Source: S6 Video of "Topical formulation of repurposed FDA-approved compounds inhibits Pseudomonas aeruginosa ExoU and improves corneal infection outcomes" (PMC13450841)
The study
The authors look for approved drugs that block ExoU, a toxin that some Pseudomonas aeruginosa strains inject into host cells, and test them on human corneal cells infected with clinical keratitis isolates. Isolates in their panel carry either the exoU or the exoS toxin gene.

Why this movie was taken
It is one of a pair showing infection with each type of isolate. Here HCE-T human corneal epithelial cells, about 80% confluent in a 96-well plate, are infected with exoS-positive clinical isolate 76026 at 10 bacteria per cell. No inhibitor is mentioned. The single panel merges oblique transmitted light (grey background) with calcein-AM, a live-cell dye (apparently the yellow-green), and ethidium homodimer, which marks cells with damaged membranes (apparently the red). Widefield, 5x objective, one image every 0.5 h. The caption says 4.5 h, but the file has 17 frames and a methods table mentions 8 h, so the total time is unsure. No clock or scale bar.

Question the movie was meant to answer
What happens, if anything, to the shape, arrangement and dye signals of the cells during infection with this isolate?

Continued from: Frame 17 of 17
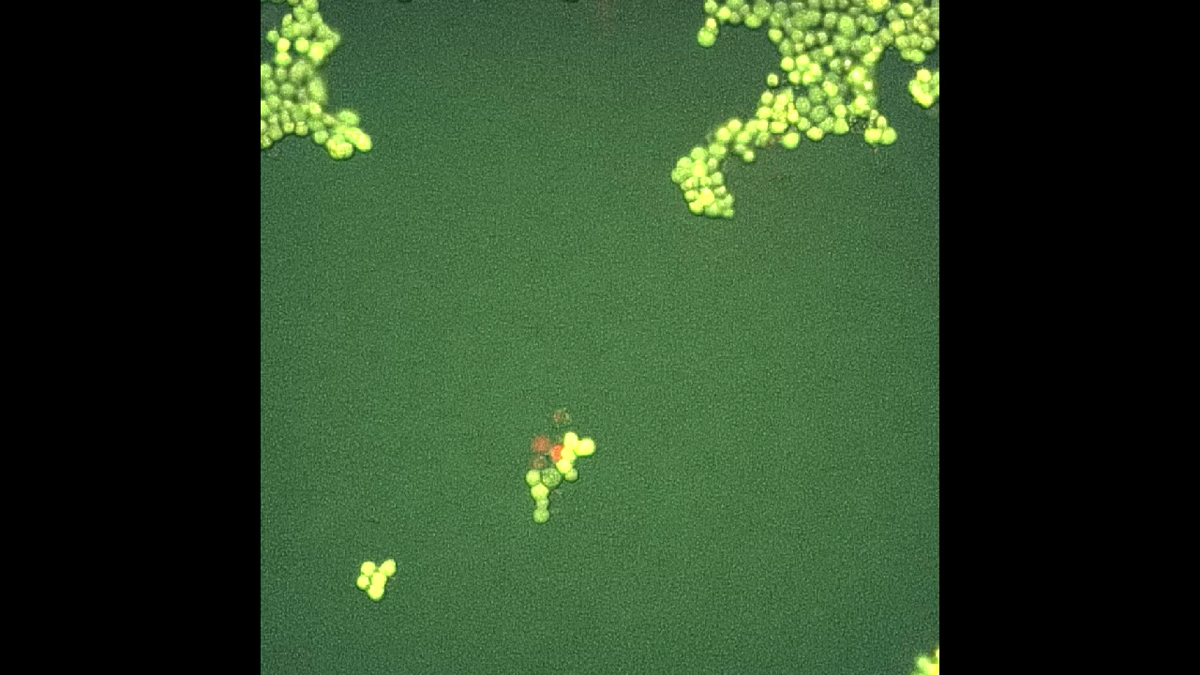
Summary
The corneal epithelial cells lost their spread shape early, some then lost membrane integrity, and finally the sheet let go. Times assume 0.5 h per frame, giving 8 h; the caption's 4.5 h does not fit this.

At 0 h, flat, calcein-retaining cells formed islands held by substrate adhesions and cell–cell contacts, with two ethidium-positive cells. Edges drew in by 1 h. By 2 h rounding was widespread, beginning at free margins, and by 3–4 h it was nearly complete, with thin tethers remaining. From about 3 h, scattered cells took up ethidium, often after losing calcein; about eleven sites were positive at 5 h. From 4–5 h a first pair of cells, and by 6 h several more, broke into calcein-bright beads, suggesting apoptosis-like blebbing. From 6.5–8 h the large sheets retracted and peeled as connected, mostly calcein-positive groups, fastest after 7 h.

In other work, ExoS disables Rho- and Ras-family signalling, and the related ExoT, carried by nearly all strains, can disassemble focal adhesions (PMC8853526). Such activities probably explain the rounding, but no toxin is seen here.

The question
During infection the cells retract, round up and separate, then leave as joined groups, while most visible cells keep calcein and few gain ethidium. The movie clearly answers what happens to shape and arrangement: frames 1, 3 and 5 show rounding, frames 7–9 its completion, and frames 15–17 detachment. It answers the viability part only partly. Frames 7–13 show sparse membrane failure trailing rounding, but ethidium later fades and many cells leave the view, so cumulative death cannot be counted.

The paired exoU-isolate movie differs sharply: at the same frame spacing nearly all cells lose calcein by 2.5 h, most of them still spread, ethidium later marks hundreds of nuclei, and the corpses stay in place without peeling. The two isolates thus cause different kinds of injury, but they differ in more than one gene and the fields differ in density. With no uninfected cells or toxin mutant, the cause is not established. The uncertain duration affects rates, not order.

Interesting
1. Large sheets peel in diverging directions, up to about six cell diameters in half an hour, while small islands stay nearly in place (frames 15–17). Cell–cell contacts may outlast substrate adhesion and transmit residual tension; drag on loosened sheets is an alternative. The movement is certain, the mechanism a guess. Test with E-cadherin and paxillin imaging, traction microscopy and blebbistatin.

2. Some cells lose calcein before gaining ethidium, then the ethidium signal disappears. In the smallest island, one cell is dim by 2 h, positive by 3 h and gone by 6.5 h. Small lesions may widen before DNA disperses or the corpse detaches. In the exoU movie ethidium also fades from 6.5 h although corpses remain, so detachment is not required; DNA breakdown or dispersal in the ageing culture is a guess, and focus or display could contribute. Endpoint ethidium would undercount death. I am confident of the order in a few cells, not of the cause. Test with graded-size dyes, a nuclear label, LDH release and a translocon mutant.

3. Rounding begins at free margins (frames 3–5), and in the exoU movie calcein loss also starts at margins and small gaps. Two different injuries sharing this start favours greater exposure of edge cells to bacteria over weaker anchorage alone, but does not prove it; moderately sure of the pattern. Test with a translocation reporter and an ExoS-deficient strain on patterned islands.

